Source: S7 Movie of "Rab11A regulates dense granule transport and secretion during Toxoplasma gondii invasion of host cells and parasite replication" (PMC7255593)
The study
The authors examine the small GTPase Rab11A in Toxoplasma gondii tachyzoites, single-celled parasites that replicate inside a vacuole in a host cell (human foreskin fibroblasts are used for culture). They ask where Rab11A is found and what it does in vesicle traffic and secretion.

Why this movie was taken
It is a drug-treatment test accompanying movies of untreated parasites. Intracellular parasites expressing mCherry-tagged wild-type Rab11A (red; marks Rab11A-positive vesicles) were treated with cytochalasin D ("+ CD"), which depolymerises actin filaments, for 30 min before recording. The strain also expresses IMC3-YFP, an inner membrane complex marker, but only the red channel appears in the frames seen. Single panel, live spinning-disk confocal imaging with a super-resolution module, 2 frames per second; the printed clock runs from 0 to 10 s over 21 frames. No scale bar is visible.

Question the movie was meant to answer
How are Rab11A-positive vesicles distributed, and how do they move, if at all, in parasites treated with cytochalasin D?

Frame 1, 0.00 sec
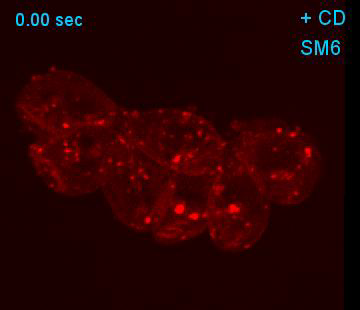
These tachyzoites, roughly seven or eight pressed together as they would be inside a host-cell vacuole, keep making and delivering membrane and secretory cargo as they grow. Rab11A is one of the switches in that traffic: in other eukaryotes its GTP-bound form sits on recycling and post-Golgi vesicles and recruits motors and tethers, while its GDP-bound form is extracted to the cytosol. In *Toxoplasma*, other work links the transport of secretory vesicles such as dense granules to actin filaments and myosin F. Cytochalasin D therefore probes whether Rab11A vesicles need actin to move, though it also affects host actin.

After 30 min of drug, the parasites still hold Rab11A on membranes: mCherry-Rab11A marks many small puncta in the cytoplasm and along the cell edges, above a dim, probably cytosolic pool. A few parasites also carry much larger, brighter bodies deep in the cell, which could be Golgi or endosome-like compartments, or vesicles clustered below resolution. The darker interior areas are probably nuclei excluding the protein. So actin disruption has not stripped Rab11A from vesicles or emptied the cortex, but without an untreated cell here I cannot say whether the large bodies result from the drug. A single frame says nothing yet about motion.

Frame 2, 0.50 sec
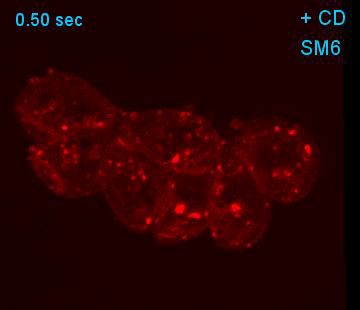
Over this half second the Rab11A compartments largely hold their places, and none makes a clear directed run. The large bright bodies deep in the parasites and most cortical puncta can be matched one to one, keeping their spacing within each cell. Puncta at opposite ends of the group shift together in opposite directions, but the image border tilts the same way, so this is rotation of the frame (probably from alignment), not transport.

What remains is local: in the end parasite farthest from the paired-cell end, an elongated Rab11A patch now reads as two spots, and a few small puncta between neighbouring cells sharpen or change shape. These could be vesicles jiggling in place or slipping through the focal plane; one interval cannot establish fission. This fits loss of actin-based transport, since motors such as myosin F would lack tracks, but vesicles that pause or are tethered would look the same over 0.5 s.

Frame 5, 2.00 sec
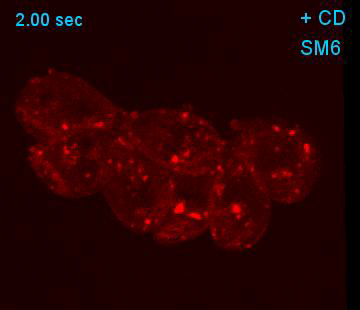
Rab11A compartments remain essentially parked through 2 s, so these drug-treated parasites show confined rather than long-range vesicle movement. The large bodies in the central parasites keep their positions, as does the small punctum beside the one nearest the end parasite, and most cortical spots stay at the same sites. A freely diffusing small vesicle would probably wander noticeably in this time, so many may be tethered, crowded or docked rather than simply lacking a track.

Smaller Rab11A structures are less fixed. In the parasite just beside the pair, three puncta sit close together until 1.5 s; by 2 s one has lost most of its signal and a second is dimming, while the third stays bright at its site. None leaves a path, so they probably dropped out of the focal plane, though vesicle loss by fusion would look the same. On the outer edge of the upper central parasite, an elongated patch becomes one compact spot. Interior puncta in the upper cell of the pair fade, and a faint punctum appears in its partner, again without a path. The two-spot patch in the end parasite again looks nearly continuous, which argues against fission.

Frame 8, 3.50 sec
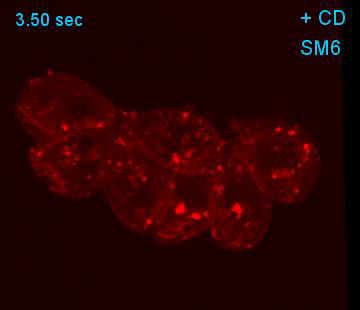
Rab11A compartments stay confined through 3.5 s, with no sustained run. What motion there is consists of small shifts and reshaping in place. In the lower central parasite nearest the end cell, the large body keeps its position while its outline goes from a compact mass with a small punctum below it to a hooked shape. That suggests a cluster of vesicles or a tubular compartment rearranging locally, though rotation through the focal plane could look the same. In the neighbouring parasite, the elongated body rounds up by 3 s and starts to lengthen again, while a small satellite at the cell edge, present since the start, stays distinct from it.

In the end parasite, faint Rab11A puncta now link the bright spot near the cell edge to the interior row, forming a chain around the dark centre. Both ends and a punctum between them were already there, so this is probably vesicles entering focus along an existing arrangement, not one vesicle travelling. Along the same cell's edge, one punctum shifts slightly toward its stationary neighbour and stops, covering well under a spot width. Thermal jostling of a tethered vesicle would suffice for that, with no motor required.

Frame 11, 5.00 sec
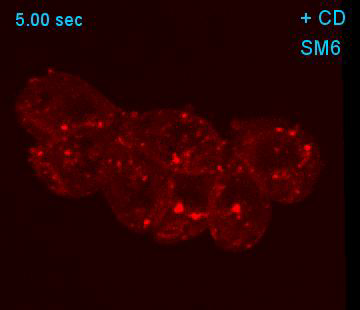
Rab11A compartments are still confined at 5 s, and several shape changes look reversible, as expected for jostling around fixed sites rather than progressive transport. In the lower central parasite nearest the end cell, the hooked large body is a compact mass with a small punctum just below it again. In its neighbour, the body lengthens toward the satellite at the cell edge: the gap between them begins to fill at 4 s and is hardly resolved at 5 s. Two vesicles held close together, or a tubule linking them and tilting into focus, would explain this without fusion.

In the end parasite, the chain of Rab11A puncta from the bright spot near the cell edge inward to the interior row is nearly continuous at 4 to 4.5 s, then thins at its inner end by 5 s while its two ends stay put. The row itself alternates between beaded and continuous, too variably, and too close to the limit set by compression, to call fusion or fission. Retention near the cortex without apparent runs suggests that anchoring survives the drug, perhaps through the inner membrane complex or its microtubules, which the Rab11A signal cannot show.

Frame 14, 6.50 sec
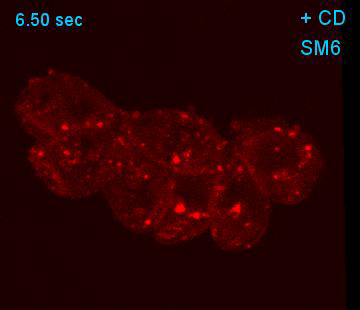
Rab11A compartments still hold their sites through 6.5 s, while the smaller structures beside them keep rearranging. In the lower central parasite nearest the end cell, the large body loses its distinct lower punctum by 5.5 s, and weak signal on the side facing the neighbouring parasite strengthens into a short projection by 6.5 s. In that neighbour, the elongated body and its edge satellite, almost merged at 5 s, part partly at 6 s and are bridged again at 6.5 s. The satellite keeps its place throughout, so I see no completed budding or delivery. Small vesicles held near a larger sorting compartment, or a flexible tubule moving through focus, could explain both.

In the end parasite, the tail below the bright spot resolves into a second punctum that stays near the cell edge, while the inner part of the chain fades and the interior row remains. The upper central parasite's outer spot broadens and dims at the same site. Local fluctuation thus persists under cytochalasin D without visible long-range transport.

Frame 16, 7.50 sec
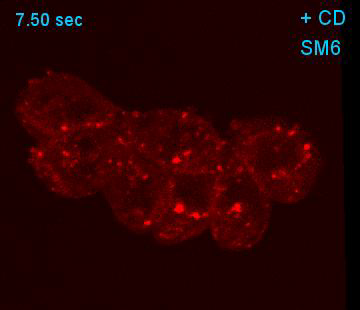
Rab11A compartments stay at their established sites through 7.5 s, and again only their fine structure changes. In the lower central parasite nearest the end cell, the large body's projection toward its neighbour is weak and spot-like at 7 s and clearer at 7.5 s, but it does not disappear. This modest change fits a flexible tubule or attached vesicle swinging through focus better than a carrier being released. The neighbour's satellite stays near the cell edge, still partly bridged to its main spot, so delivery remains undocumented.

In the end parasite, the chain of Rab11A puncta curving inward from the bright spot becomes clearer again, although less continuous than at 4 to 4.5 s. The bright spot and the interior row hold their places while the chain fades and returns between them. That recurrence supports vesicles coming in and out of focus along an existing arrangement, perhaps skirting the nucleus, rather than a vesicle travelling inward. Without a matched untreated cell, this stasis is consistent with actin dependence but cannot establish it.

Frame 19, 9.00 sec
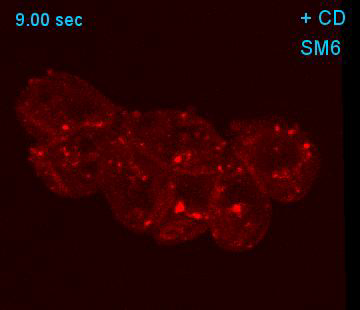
Rab11A compartments still show confined remodelling rather than transport at 9 s: their sites persist while small neighbouring membranes change shape. In the upper central parasite, the large body stays put and its companion, a separate spot throughout, turns from a slanted rod at 8 to 8.5 s into an upright, hooked shape at 9 s. The gap between them does not widen, so nothing is being released; a flexible tubule or a few held vesicles turning in place would look like this.

In the lower central parasite nearest the end cell, the large body keeps a faint projection. In its neighbour, the satellite is almost joined to the main spot at 8 s and partly separate by 8.5 to 9 s, when it also sits slightly further along the cell edge. The inward chain in the end parasite loses definition by 8 to 9 s while the bright spot and interior row remain, which supports focus as the cause of its coming and going. Retained local fluctuation argues against complete immobilisation, whatever limits longer runs.

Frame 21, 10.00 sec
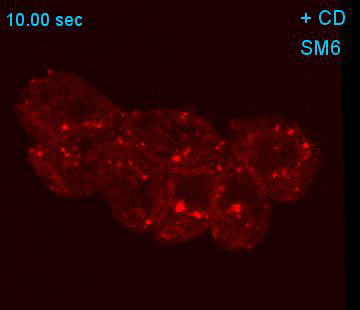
Rab11A compartments end the recording essentially where they began: over 10 s under cytochalasin D, I see local fluctuation but no sustained run. About four in five of the brighter compartments present at 0 s are still at their sites, within about a twentieth of a parasite's width. In the upper central parasite, the companion straightens from its hooked shape by 9.5 s and again lies as a slanted rod, still separate from the large body and no farther away. In the lower central parasite nearest the end cell, the small punctum beneath the large body becomes visible again while the projection persists, and its neighbour's satellite remains partly bridged to the main spot. Flexible tubules or tethered vesicles explain these changes better than completed budding.

Between these parasites, two puncta hold their sites while fainter ones come and go without a traceable path, probably through focus. In the untreated movies, taken at the same rate, puncta change places more within 10 s, and one can be followed along a cell edge for about a third of a parasite's width in 2 s. The stasis here is therefore what loss of actin tracks would produce, although one treated vacuole is a small sample and rare, slow or out-of-plane runs could be missed.

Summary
Toxoplasma tachyzoites deliver new membrane and secretory cargo through vesicles. In other eukaryotes, GTP-bound Rab11A recruits motors and tethers to such carriers. Other work in this parasite links dense granule and Rab6 vesicle movement to actin and myosin F (PMC7880465). After 30 min in cytochalasin D, these parasites still held mCherry-Rab11A on cortical and cytoplasmic puncta and, in some cells, on larger deep bodies (0 s).

Most traceable compartments kept their sites through 10 s, apart from a small rotation of the whole field in the first half second. Their fine structure kept changing. In the lower central parasite nearest the end cell, the large body was hooked at 3.5 s, compact again by 5 s, and then showed a weak projection of varying brightness. In its neighbour, an edge satellite present from the start was distinct until 3.5 s, almost merged with the main body at 5 s, and partly separate at 6 s and again from 8.5 s. The upper central parasite's companion changed shape but stayed separate at a similar distance. Near the pair, one punctum faded by 2 s and a second by 2.5 s, both without a path. Tethered vesicles or flexible tubules, with focus changes, probably explain these events. I saw no sustained run, completed budding or delivery.

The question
Rab11A compartments in treated parasites are spread through the cytoplasm and along the cortex, with large bodies in some cells. Where they could be followed, they moved only locally: about four in five of the brighter ones present at 0 s were still at their sites at 10 s, and none ran as far as a third of a parasite's width.

Untreated parasites filmed at the same rate look different. Their puncta rearrange more within 10 s, and one can be followed along a cell edge for about a third of a parasite's width in 2 s. This supports actin-dependent transport of Rab11A vesicles. It is a comparison of one treated vacuole with two untreated ones, and host actin is affected too. Faint puncta came and went without traceable paths, and fast, rare, slow or out-of-plane runs could escape one plane sampled every 0.5 s.

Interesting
First, in the end parasite a curved chain of Rab11A puncta joins a bright spot near the cell edge to an interior row; it is clearest at 3.5 to 4.5 s, fades, and partly returns at 7.5 s. I am confident that it recurs, less that it is one structure, and the beading of its row and of the row between the paired cells is near the limit set by compression. Microtubules are an unlikely track inside the cell, since in this parasite they lie at the pellicle and oryzalin leaves dense granule transport intact (PMC7880465). Co-imaging with nuclear and endoplasmic reticulum markers would test whether the chain skirts the nucleus.

Second, only some parasites show large Rab11A bodies. In one of the two untreated movies a minority of parasites also carry prominent bright bodies, so the drug is not needed to produce them; cell-cycle stage or focal plane may be enough. Cytochalasin D does break up the Rab6 compartment into several large pieces (PMC7880465), so a contribution remains possible. Z-stacks with Golgi, endosome and daughter-bud markers, with and without drug, would distinguish these.

Third, satellites stay beside stationary bodies while the gap between them fills and clears, suggesting tethering or flexible tubules without actin tracks. I am confident that the gap changes, but not of membrane continuity, and the finest outline changes may owe something to compression. Faster volumetric imaging and correlative electron microscopy would test it; cytochalasin-resistant parasite actin would separate host from parasite effects.

